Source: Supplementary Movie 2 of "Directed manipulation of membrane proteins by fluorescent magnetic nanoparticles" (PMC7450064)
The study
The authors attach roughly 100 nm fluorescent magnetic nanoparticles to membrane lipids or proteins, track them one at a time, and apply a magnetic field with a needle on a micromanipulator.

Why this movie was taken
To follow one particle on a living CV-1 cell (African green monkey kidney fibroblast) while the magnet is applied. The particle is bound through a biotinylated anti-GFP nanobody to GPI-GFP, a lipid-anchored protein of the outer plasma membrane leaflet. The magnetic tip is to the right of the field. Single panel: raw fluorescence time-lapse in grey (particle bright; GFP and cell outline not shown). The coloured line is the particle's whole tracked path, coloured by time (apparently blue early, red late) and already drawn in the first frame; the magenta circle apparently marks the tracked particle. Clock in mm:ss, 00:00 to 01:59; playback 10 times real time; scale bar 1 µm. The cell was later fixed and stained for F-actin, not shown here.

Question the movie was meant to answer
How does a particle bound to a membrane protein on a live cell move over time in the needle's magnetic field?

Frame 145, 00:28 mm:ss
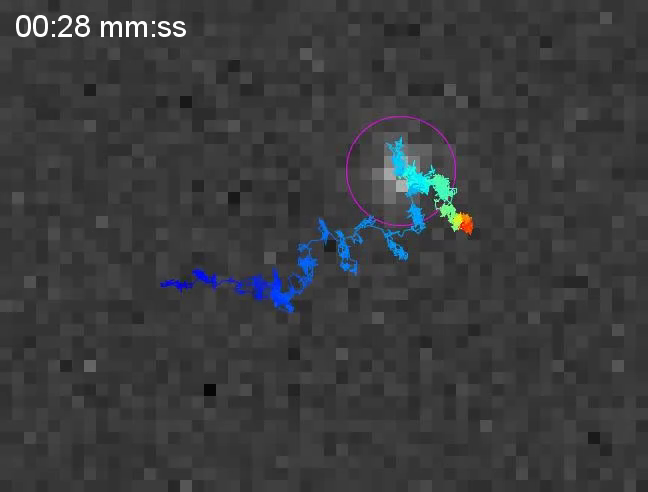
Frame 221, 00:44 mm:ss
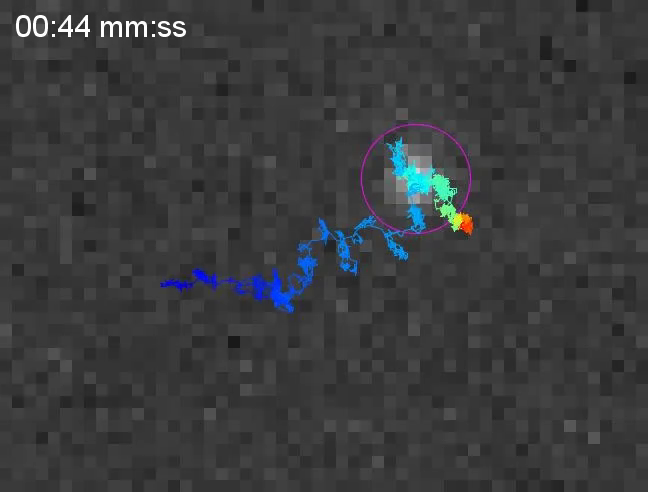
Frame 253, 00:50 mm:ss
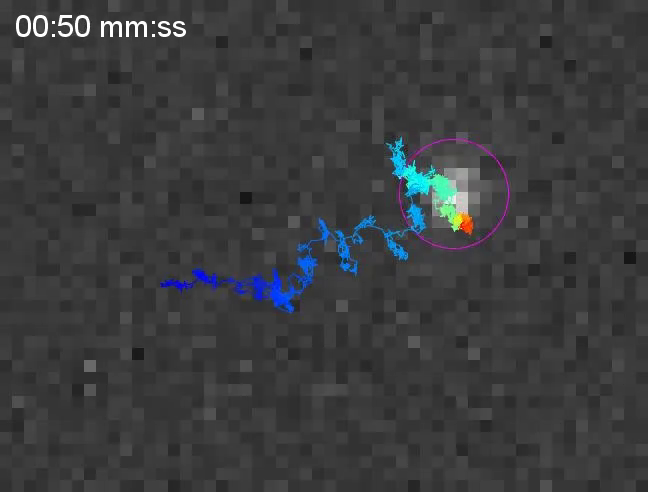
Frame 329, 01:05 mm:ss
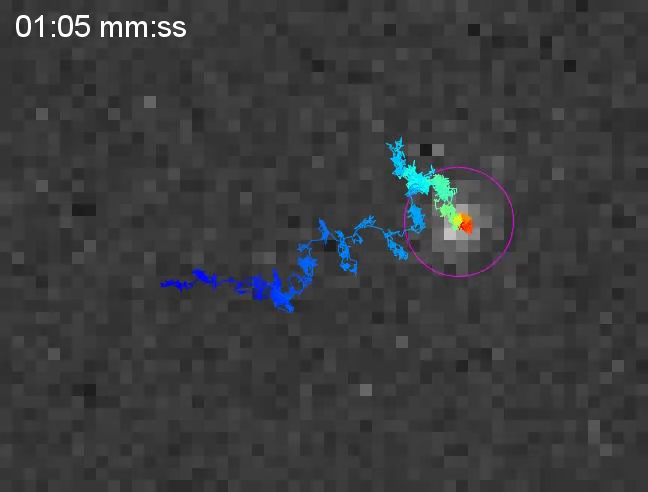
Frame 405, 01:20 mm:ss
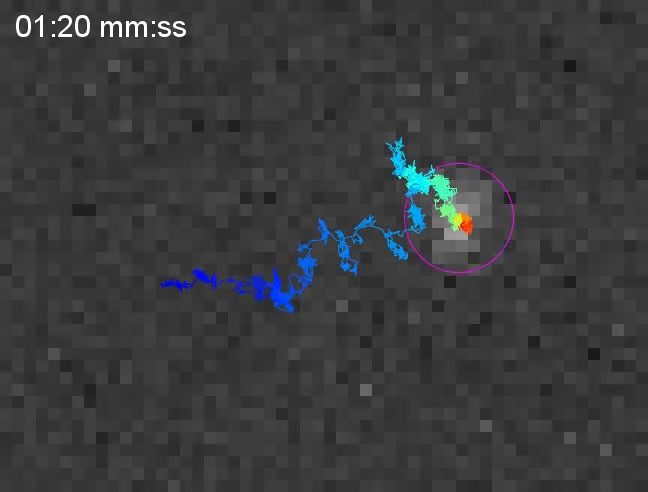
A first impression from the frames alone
From about 28 s the anchored GPI-GFP may follow one straight oblique edge and stop at its magnet-side end. Seen: the arm explored at 28-33 s, the 33-47 s patch, the next knot and the final cluster form one narrow, roughly straight band. It is about 0.9 µm long and roughly 50 degrees off the pull axis. The particle meets this band partway along, first goes along it away from the needle, then returns along it in stages and stops at the end nearest the magnet. The notes treat these as separate sideways detours. Inference: one linear obstacle, such as an actin bundle, membrane ridge or cell edge, deflects the anchor, and only the part of the pull lying along it moves the cargo. Other explanations are chance alignment in a single path or an uneven membrane slope.

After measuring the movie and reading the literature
Pulled membrane particle follows an oblique actin bundle
In one particle, magnetic pulling across a living cell stopped at a slanting line, along which the particle moved back and forth before resting at the magnet-side end, and the authors already report this as sliding along a bundled actin filament.

What cannot be tested here comes first: the cause. There is one particle, one cell and one encounter; actin was stained after fixation, and no actin perturbation or second needle angle is shown for it.

A GPI-anchored protein sits in the outer leaflet, so a sideways pull should drag it toward the magnet unless something stands in its way. This particle travels right and up for 28 s, then meets a slanting line and does not cross it. Motion across the line falls from a mean 67 to about 1 nm/s. Along it the particle first runs away from the needle, holds from 33 to 47 s, steps at 47 and 55-61 s to the magnet-side end, and stops. The band is 943 nm long with 41 nm SD across, at -44°, with an 83 nm kink at the 47-56 s knot.

One narrow band can be luck: shuffled or random paths match its shape in 3-21% of trials. The jitter is stronger evidence. From 28 to 47 s steps are 1.75 times larger along -40° than across, and this survives correction for scanning windows, at p=0.03. Simulated free walks and isotropic boxes did not reach 1.75, while channels of 80-100 nm gave 1.6-1.8. The weak points are these. Only the 33-47 s hold is significant by itself; anisotropy builds from about 16 s; the resting cluster is elongated along another axis, -77°; no simple channel fits width and ratio together; and an elongated trap fits the hold nearly as well.

The check the first reader asked for is in print. The authors registered this track to dorsal F-actin (Fig. 4b), arrowed an oblique filament, and wrote that the particle slowed near a thick bundled filament and slid along it toward the needle. Their Fig. 2b shows pulled lipid particles sliding along an oblique bilayer defect, a clear example of an edge steering the pull. They leave open actin, attached proteins, matrix or a coated pit, and told reviewers that particles can become immobile with or without the magnet. The final stop therefore need not be due to the bundle.

The observation is confirmed and its interpretation supported, but it is the authors' own finding. The leftover is small: a backward run, a stay without net progress, and squeezed jitter in one particle. Actin fences and actin-aligned GPI patterns are known.

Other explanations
1. A chain of binding sites or elongated traps, the last one a stop such as a coated pit, about 18%. For: distinct dwells; only the hold is significantly anisotropic by itself; a 200 x 80 nm box gives ratio 1.54 and position SD 59 x 28 nm, close to the observed 62 x 34 nm. The authors name a pit, and tell reviewers that particles become immobile irrespective of the magnet. Against: does not by itself explain why the traps line up.
2. Chance alignment of a biased walk plus sticking, about 10%. For: shape null 3-21%, scan-corrected p=0.03. Against: the loss of cross-band drift, and step ratios that free simulations did not reach.
3. Membrane ridge or slope, about 5%. For: brightness falls from 43 to 24-32 units in the first 40 s, but bleaching may explain it. No height data.
4. Tracking or display artefact, about 2%. Against: blob and circle agree, late jitter is 15-18 nm, and no repeated frames were found.

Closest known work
Nearest: PMC7450064 (source, opened): same particle, same reading. What is left over is only the along/across step measurement, the initial backward run and the null tests.
PMC5500227 (opened, passages): potassium channels transiently confined by super-resolved actin fences; same barrier idea, but transmembrane cargo, no pulling, compartments not a line.
PMC13113970 (opened, passages): GPI probe patterns aligned with actin, lost with latrunculin or cholesterol depletion; ensemble imaging, no force, diffusion unchanged.
PMC5691105 (search abstract only): transient immobilisations of GPI proteins lasting seconds; relevant to the arrest, not the line.

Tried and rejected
Straightness as proof: rejected, matched by 3-21% of nulls.
A sharp switch to channel-like jitter at 28 s: rejected, anisotropy builds from about 16 s.
A 19 s channel as a firm claim: narrowed to the 33-47 s hold.
Cell edge as obstacle: rejected, Fig. 4a places the track inside the cell.
Earlier side arms as parallel barriers: axes from -43 to -84° on 10-47 points each; windows from 5 s to 28 s not significant (p=0.15 each); not pursued.
Track-actin correlation by number: not possible, judged by eye.

